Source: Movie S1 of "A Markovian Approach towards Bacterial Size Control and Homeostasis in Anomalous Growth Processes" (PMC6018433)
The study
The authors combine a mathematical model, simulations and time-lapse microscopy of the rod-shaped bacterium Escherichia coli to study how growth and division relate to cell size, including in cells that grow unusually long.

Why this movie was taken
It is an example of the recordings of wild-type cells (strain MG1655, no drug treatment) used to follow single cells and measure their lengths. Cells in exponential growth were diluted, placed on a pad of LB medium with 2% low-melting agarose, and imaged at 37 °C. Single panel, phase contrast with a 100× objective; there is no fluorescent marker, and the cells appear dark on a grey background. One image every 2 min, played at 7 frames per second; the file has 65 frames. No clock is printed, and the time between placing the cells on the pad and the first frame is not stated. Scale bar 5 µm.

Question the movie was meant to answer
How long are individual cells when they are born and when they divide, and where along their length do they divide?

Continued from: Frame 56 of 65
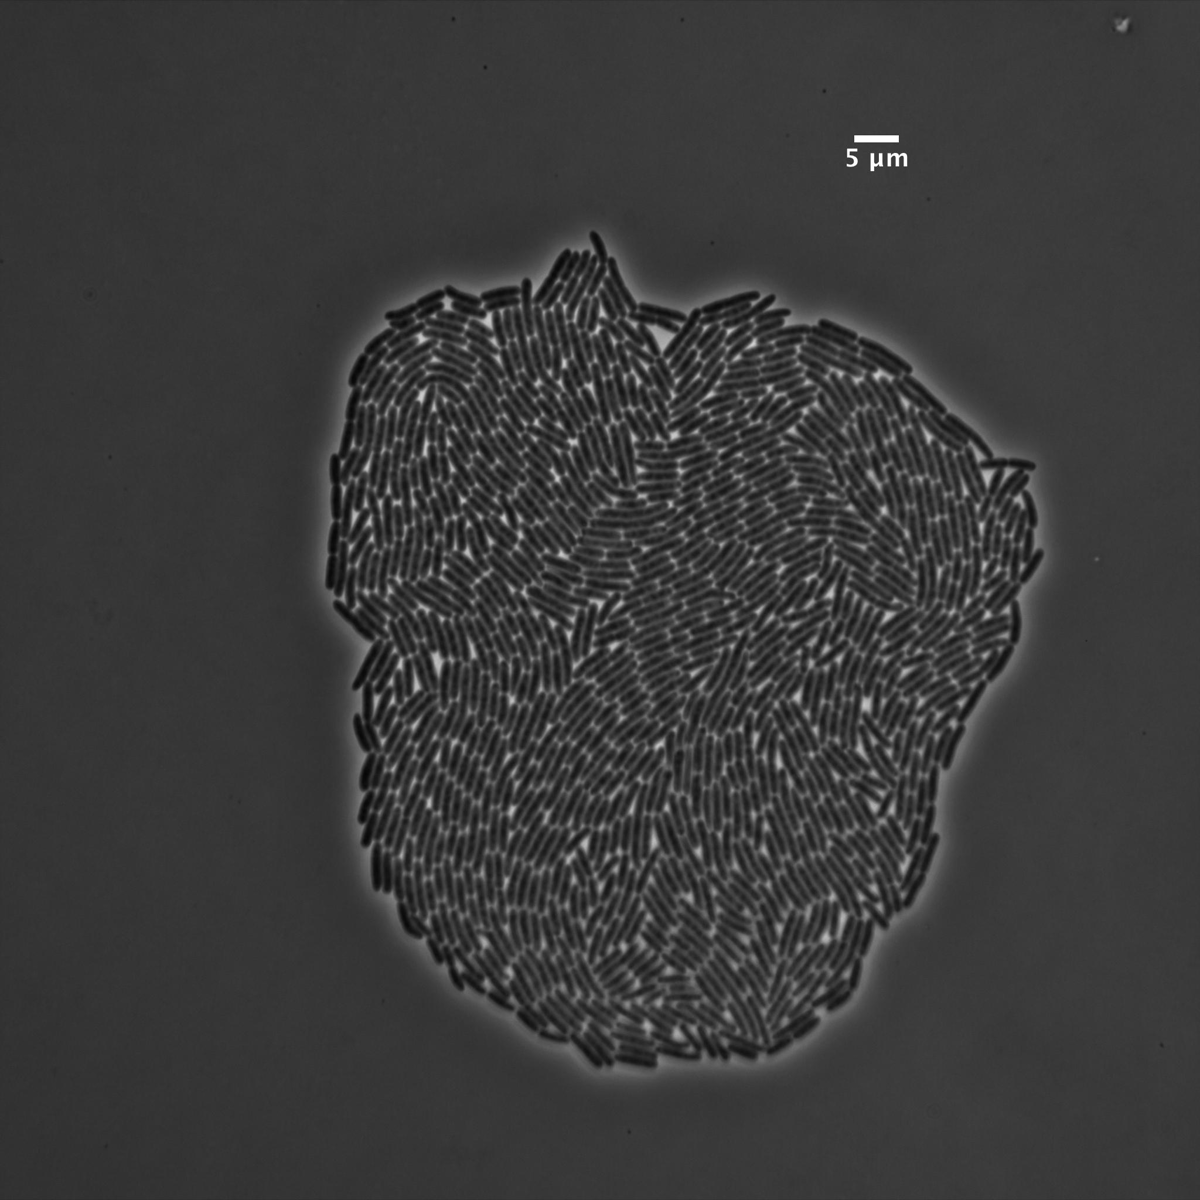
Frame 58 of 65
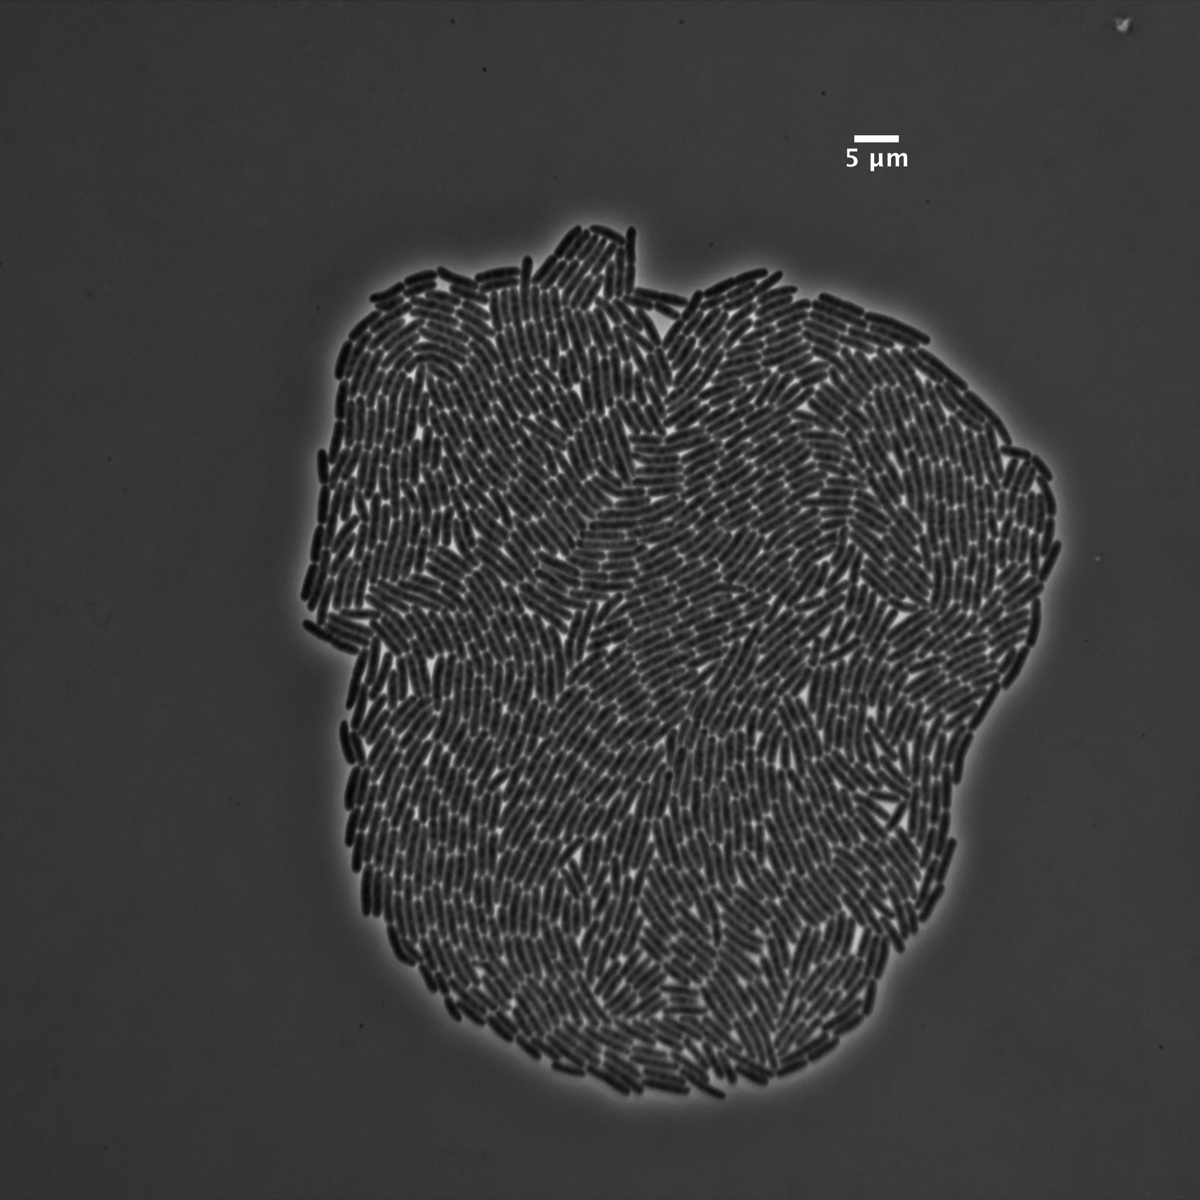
The colony keeps expanding by about 5–6% both ways in 4 min, still near a 24 min doubling, and its edge cells continue to yield to that growth by turning. At the top of the tuft, the outermost rod folds down across its neighbours within the first 2 min, while the flank rod beside it swings upright. At the right-hand lobe, the jutting end cells bend down against the margin, mainly in the last 2 min, and shrink the gap beneath them.

On the left, the margin chain above the notch keeps rotating the same way, to about 25–30°, becoming a projecting shelf that parts from the chain above. Expansion behind it probably drives this, with the junction again acting as a hinge.

The lower-right edge cell is now clearly two cells that kink at their junction: it divided at about 8.5–9 µm, near its middle, roughly 18–20 min after its birth at close to 5 µm. Gaps open around a loose rod inside the right half and near the lower-right margin, while the bridged upper gap persists. Packing defects are therefore still being made as well as closed. No filaments or second layer appear.

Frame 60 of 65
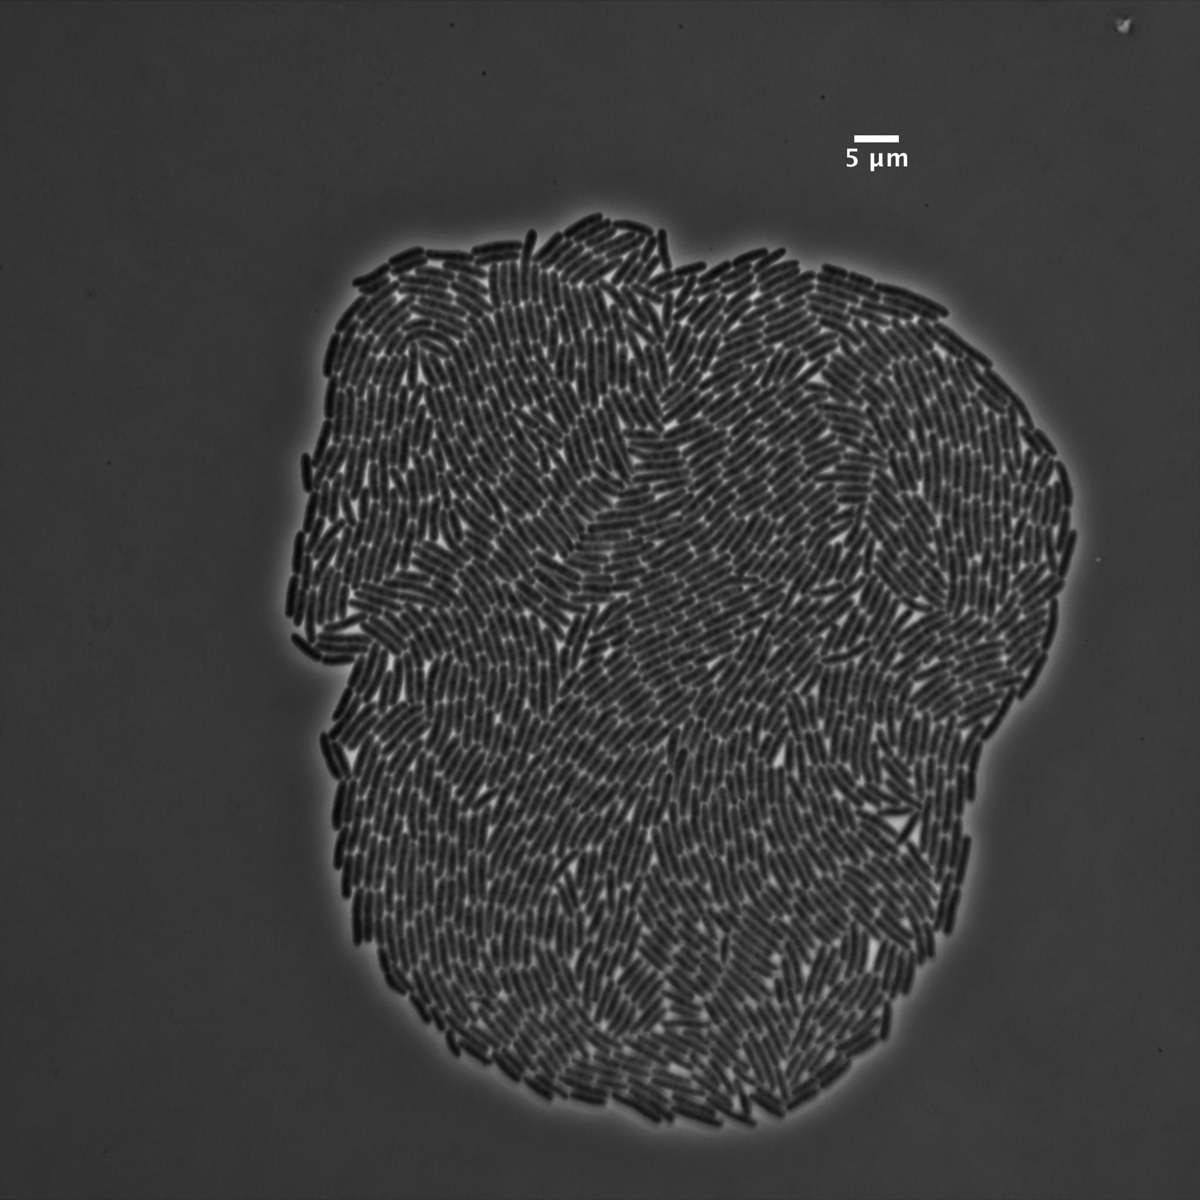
Growth pressure on both sides of the upper notch closes the bridged gap and shears the tuft into the colony. After 2 min the void is still open, with its bridging rod swung outward. In the next 2 min the tuft's upright rods lean over together toward the notch, lying at roughly 35–40° to the margin instead of about 60°, and the flanks rise around them. A whole aligned patch thus turns almost as a unit, probably because close side-by-side packing makes its rods rotate together.

At the right-hand lobe, the jutting cells are absorbed into a smooth edge. The left shelf bends into a hook whose outer pole approaches the margin above, leaving a small gap behind it. Just below, a margin rod splays and opens a new triangle. The gap around the loose rod in the right half persists.

The colony's area grows by about 12% in 4 min, a doubling near 24–25 min, the same as before. Its extremes advance a little less than this implies because notches are being filled. No filaments or second layer appear.

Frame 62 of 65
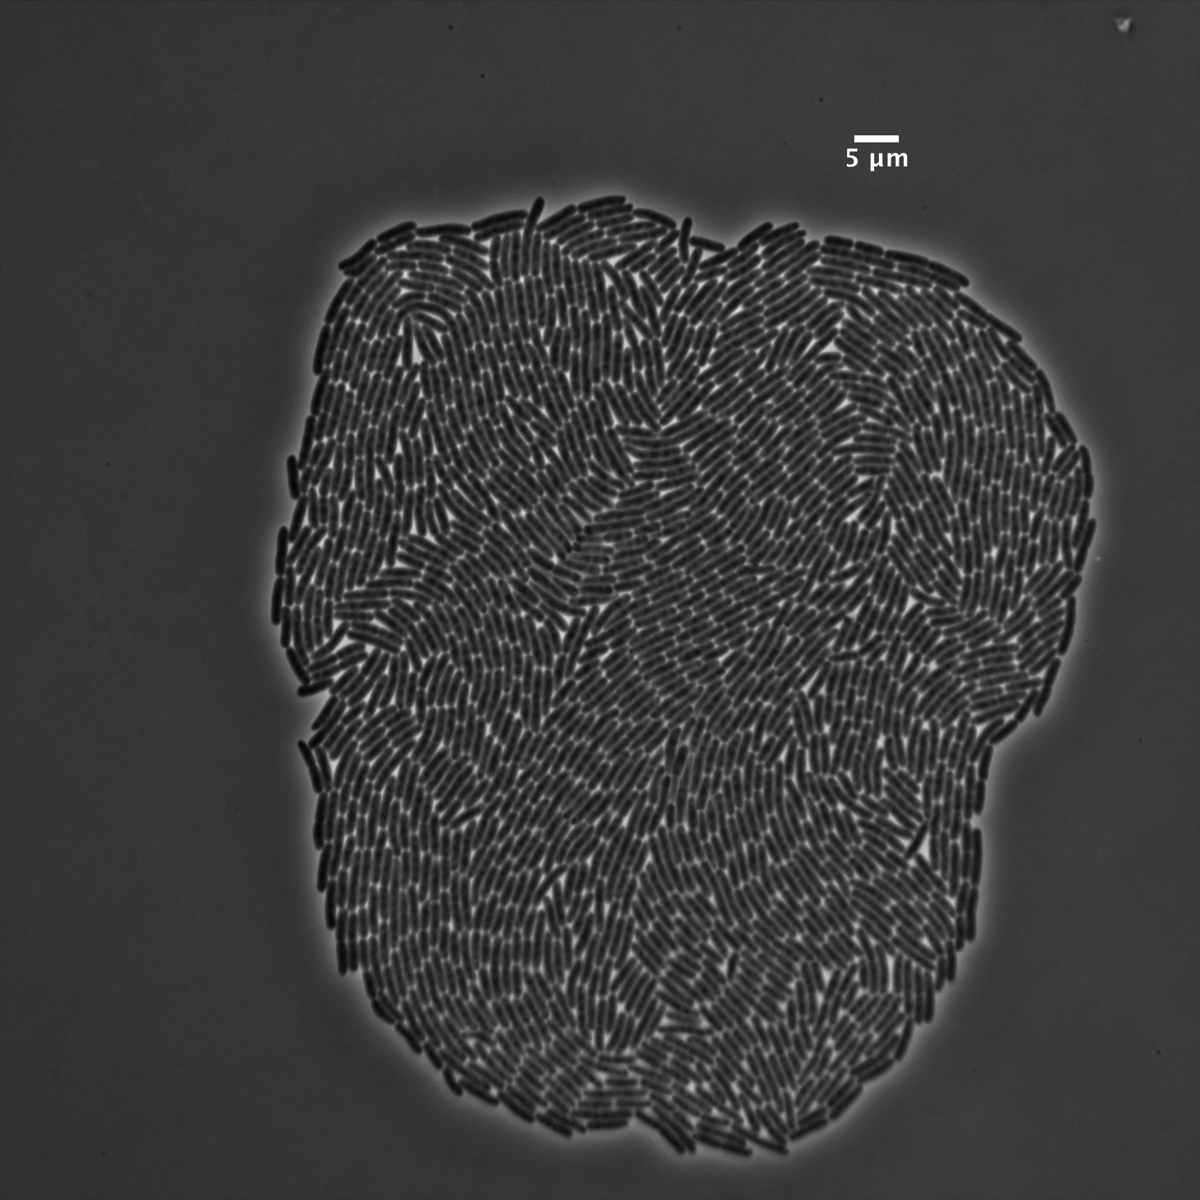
Continued growth inside the layer is closing the notches by turning their edge cells into line with their neighbours. On the left, the hooked shelf folds down and in against the colony, mostly in the first 2 min. It shrinks the gap behind its rods and leaves only a narrow slot to the lower flank, where the splayed margin rod still juts out. At the tuft, the rods flatten further, from about 35° to nearer 20° to the margin. The upright rod at the tuft's right edge separates from the flat rod it touched as interior cells probably push out between them.

The long-lived gap around the loose rod in the right half shrinks as rods close around it, and a triangular void nearby almost vanishes, mainly in the last 2 min. Another small void opens higher up where patches meet, and a shallow step forms at the lower margin, so crowding still creates defects too.

The colony's area grows by about 12% in 4 min, a doubling near 24 min. Near the colony centre one rod begins to look darker than its neighbours while the rod beside it looks paler, possibly the first tilt out of the layer; no filaments or clear second layer appear.

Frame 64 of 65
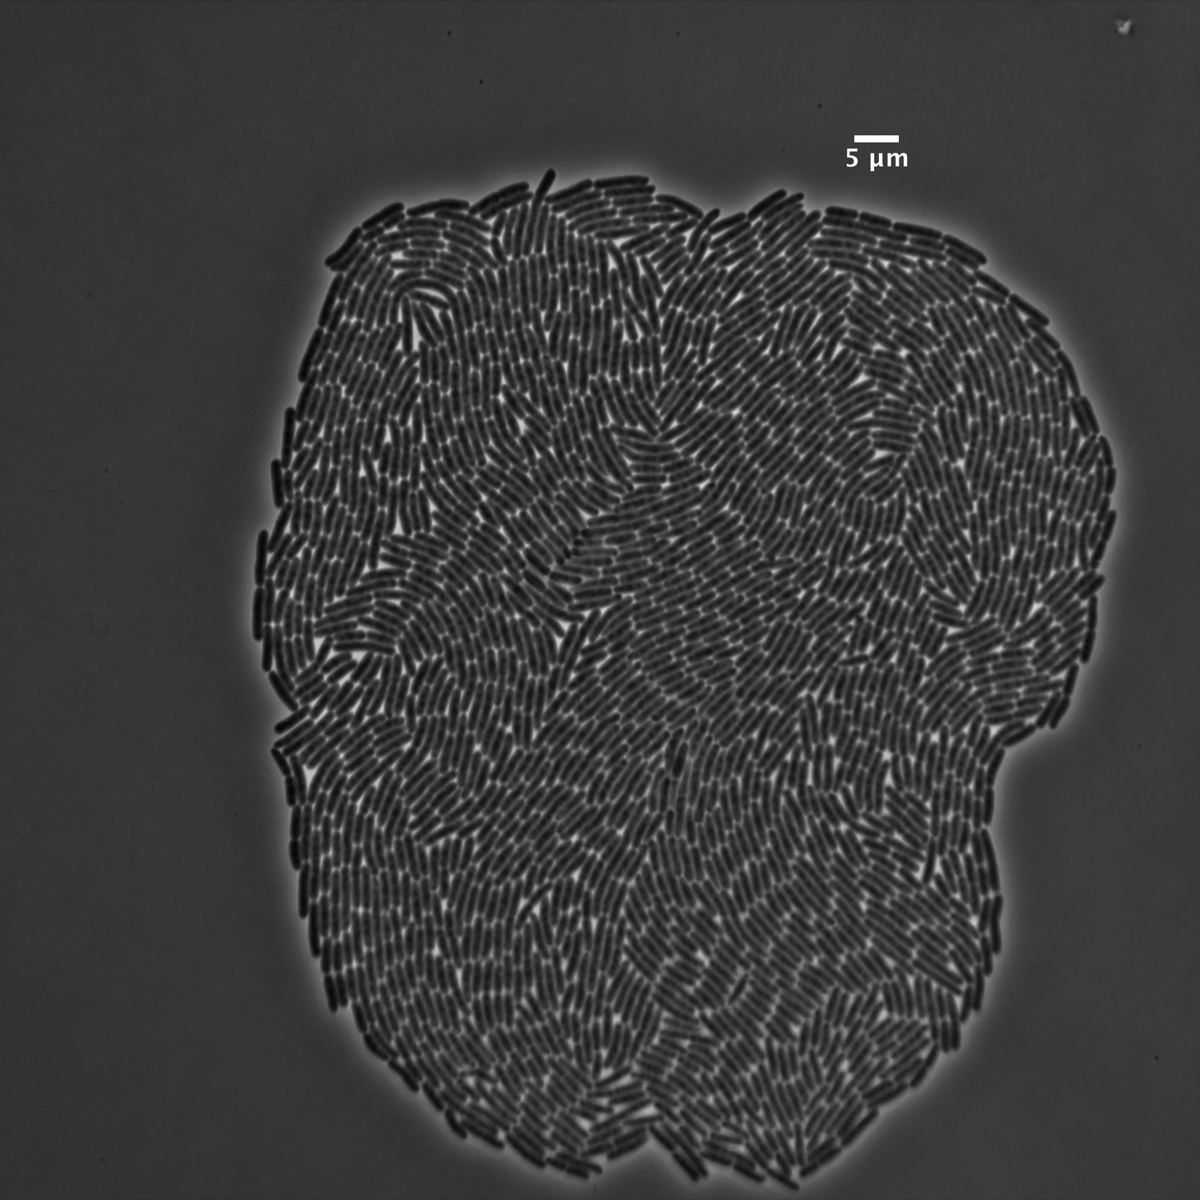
The colony is still growing at its earlier pace: its area rises by about 12% in 4 min, a doubling near 24–25 min.

Growth pressure seals the left-hand slot, mostly in the last 2 min, as the folded shelf meets the lower flank; a triangle remains behind the splayed rod. At the upper notch, the tuft's upright rod leans to about 45° and the opening shrinks. The loose rod in the right half turns nearly parallel to the nearby margin and its gap closes, mainly in the first 2 min. Rods close two voids higher up on the same schedule, but a new one opens between them, and the shallow step at the lower margin deepens into a notch as both sides advance.

The dark rod near the colony centre grows darker and the rod beside it paler and less sharply outlined, as expected if cells there are tilting or starting to overlap. In other *E. coli* microcolonies under agarose, escape into a second layer consistently starts near the centre (PMC4208374), so this may be its onset, but phase contrast cannot confirm it. No filaments appear.

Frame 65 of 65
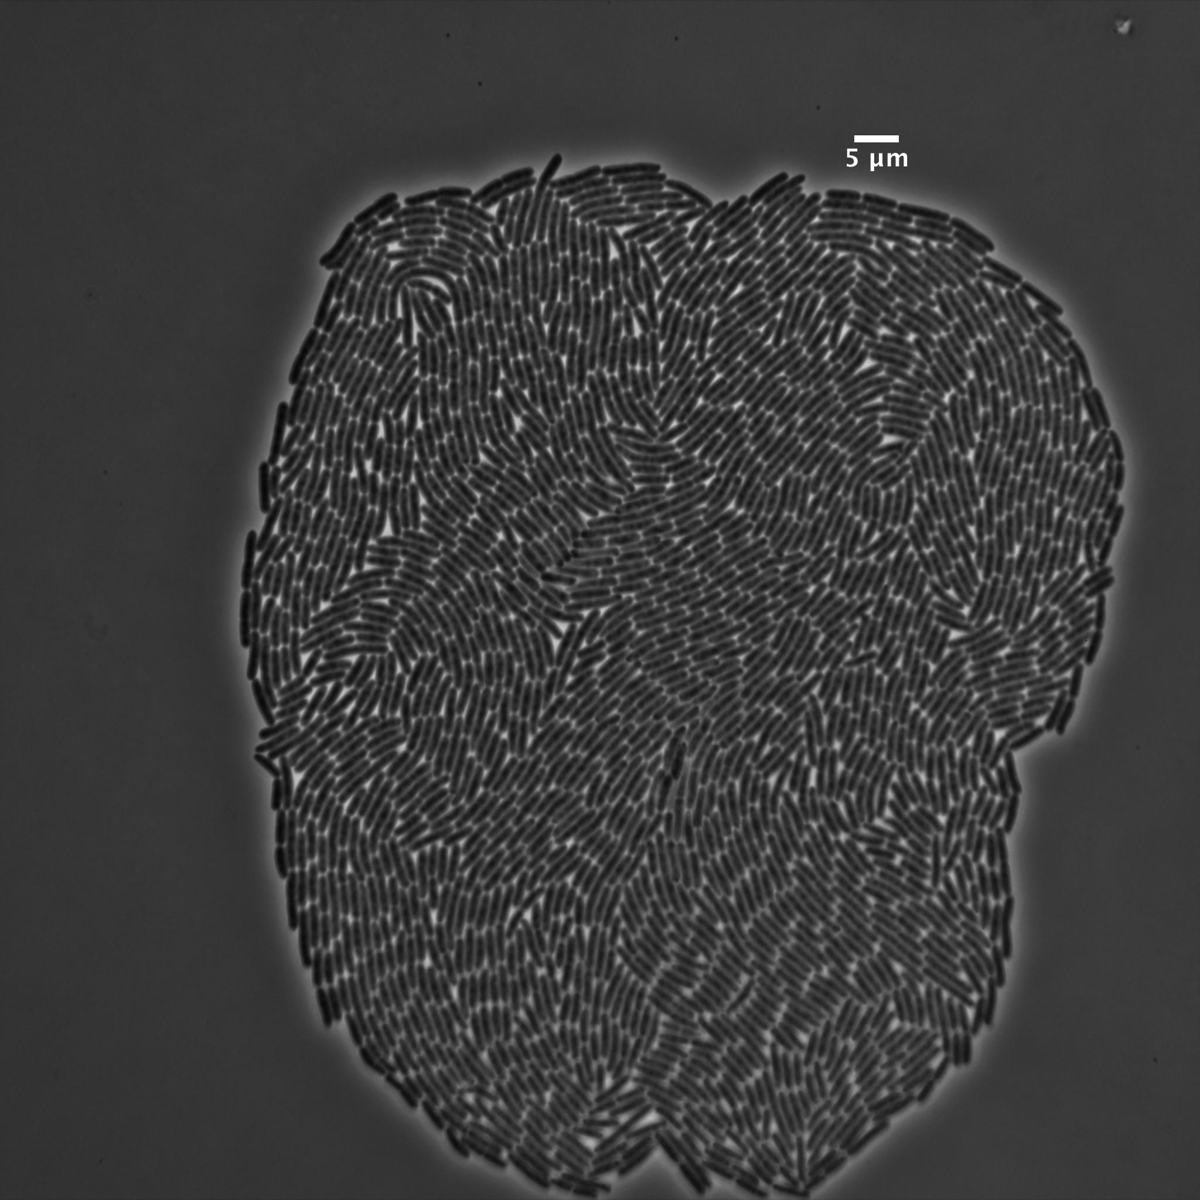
The colony ends the movie still growing: in these 2 min its area rises by about 6%, with its lower margin now at the edge of the field. That fits a doubling near 24 min, the rate of the whole recording, so neither crowding nor nutrient depletion has visibly slowed growth.

At the upper notch, the flanking patches press onto the tuft's leaning rod, which flattens into line with the rods on its right; most of its length is now enclosed, with a small void behind it, but its outer pole still reaches the margin. The triangle behind the splayed left rod shrinks. Below the right-hand lobe, by contrast, margin rods swing outward and narrow the step, probably pushed by cells behind them.

The dark central rod persists and darkens further, apparently overlapping a neighbour, and a row of poles along a nearby patch boundary also looks dark. Slight tilting or overlap is likely there, but no extended second layer is seen. No filaments appear, so division has kept up with elongation to the end.

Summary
Each *E. coli* rod elongates at nearly constant width and divides near its middle, and the daughters repeat the cycle. Known machinery (MreB-guided wall growth, FtsZ rings placed by Min and nucleoid occlusion) probably drives this, but none of it is labelled. Over 128 min the colony area grows about 37-fold, so about 45 cells become very roughly 1,700 if mean cell size holds, in a layer that stays essentially single.

At first, two microcolonies elongate and their chains buckle. They touch at about 44 min and form one monolayer by 48 min. Until about 66 min, new mass mainly fills indentations in the outline; from about 72 min the colony expands on all sides. Through all of this its area doubles steadily about every 24–25 min, with no slowing. Crowding turns chains into aligned patches: junctions between sisters act as hinges, edge rods fold into the margin, and packing gaps open at patch boundaries and mostly close. No filaments appear, so division keeps pace with growth.

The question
The movie answers this partly, through edge cells that can be followed. Three give nearly complete cycles. The lower tip rod is born at about 3.5 µm and splits at nearly 7 µm, 22–24 min later (frames 28–40). A flank rod is born at about 4.5 µm when its 9 µm parent divides, and splits at 9–10 µm, about 24 min later (frames 11–25). The outer daughter of the 9–9.5 µm lower-right rod is born at just under 5 µm and splits at 8.5–9 µm, 18–20 min later (frames 47–58). Three other margin cells divide at about 5.5–6.5 µm (frames 40–54). Newborns are therefore about 3–5 µm and dividing cells about 5.5–10 µm. The break lies at 0.46–0.51 of cell length where it could be traced, so length varies far more than relative position. These few edge cells give no reliable distributions and cannot separate size-control rules; every cell would need tracking.

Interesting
1. On the upper left, rods arch around a small void. Their orientation field holds one +1/2 defect throughout frames 40–65, which moves from about 20 to 50 µm from the colony's centre while the colony's linear size only doubles. I am confident that it persists. From other work, growing *E. coli* monolayers behave as active nematics that create ±1/2 defect pairs (PMC6180060). Comparing its motion with that of neighbouring cells would show whether it is carried by expansion or propels itself.

2. A rod near the colony centre darkens from about frame 62 while a neighbour pales and blurs, and a row of poles along a patch boundary looks dark by frame 65. Compression may be starting to tilt cells out of plane, as escape into a second layer starts near the centre of such colonies (PMC4208374). Confidence is moderate for tilt or overlap, low for a true second layer. Confocal z-stacks of cells with a membrane label, on pads of different stiffness, would test it.

3. In the three followed cycles, cells born longer also added more length (about 3.5, 4 and 5 µm for births near 3.5, just under 5 and 4.5 µm, only loosely ordered), and each roughly doubled. A constant added length would have narrowed these differences. Confidence is very low with three edge cells; segmentation of all cells with a membrane or FtsZ marker, comparing birth length with added length, would decide.

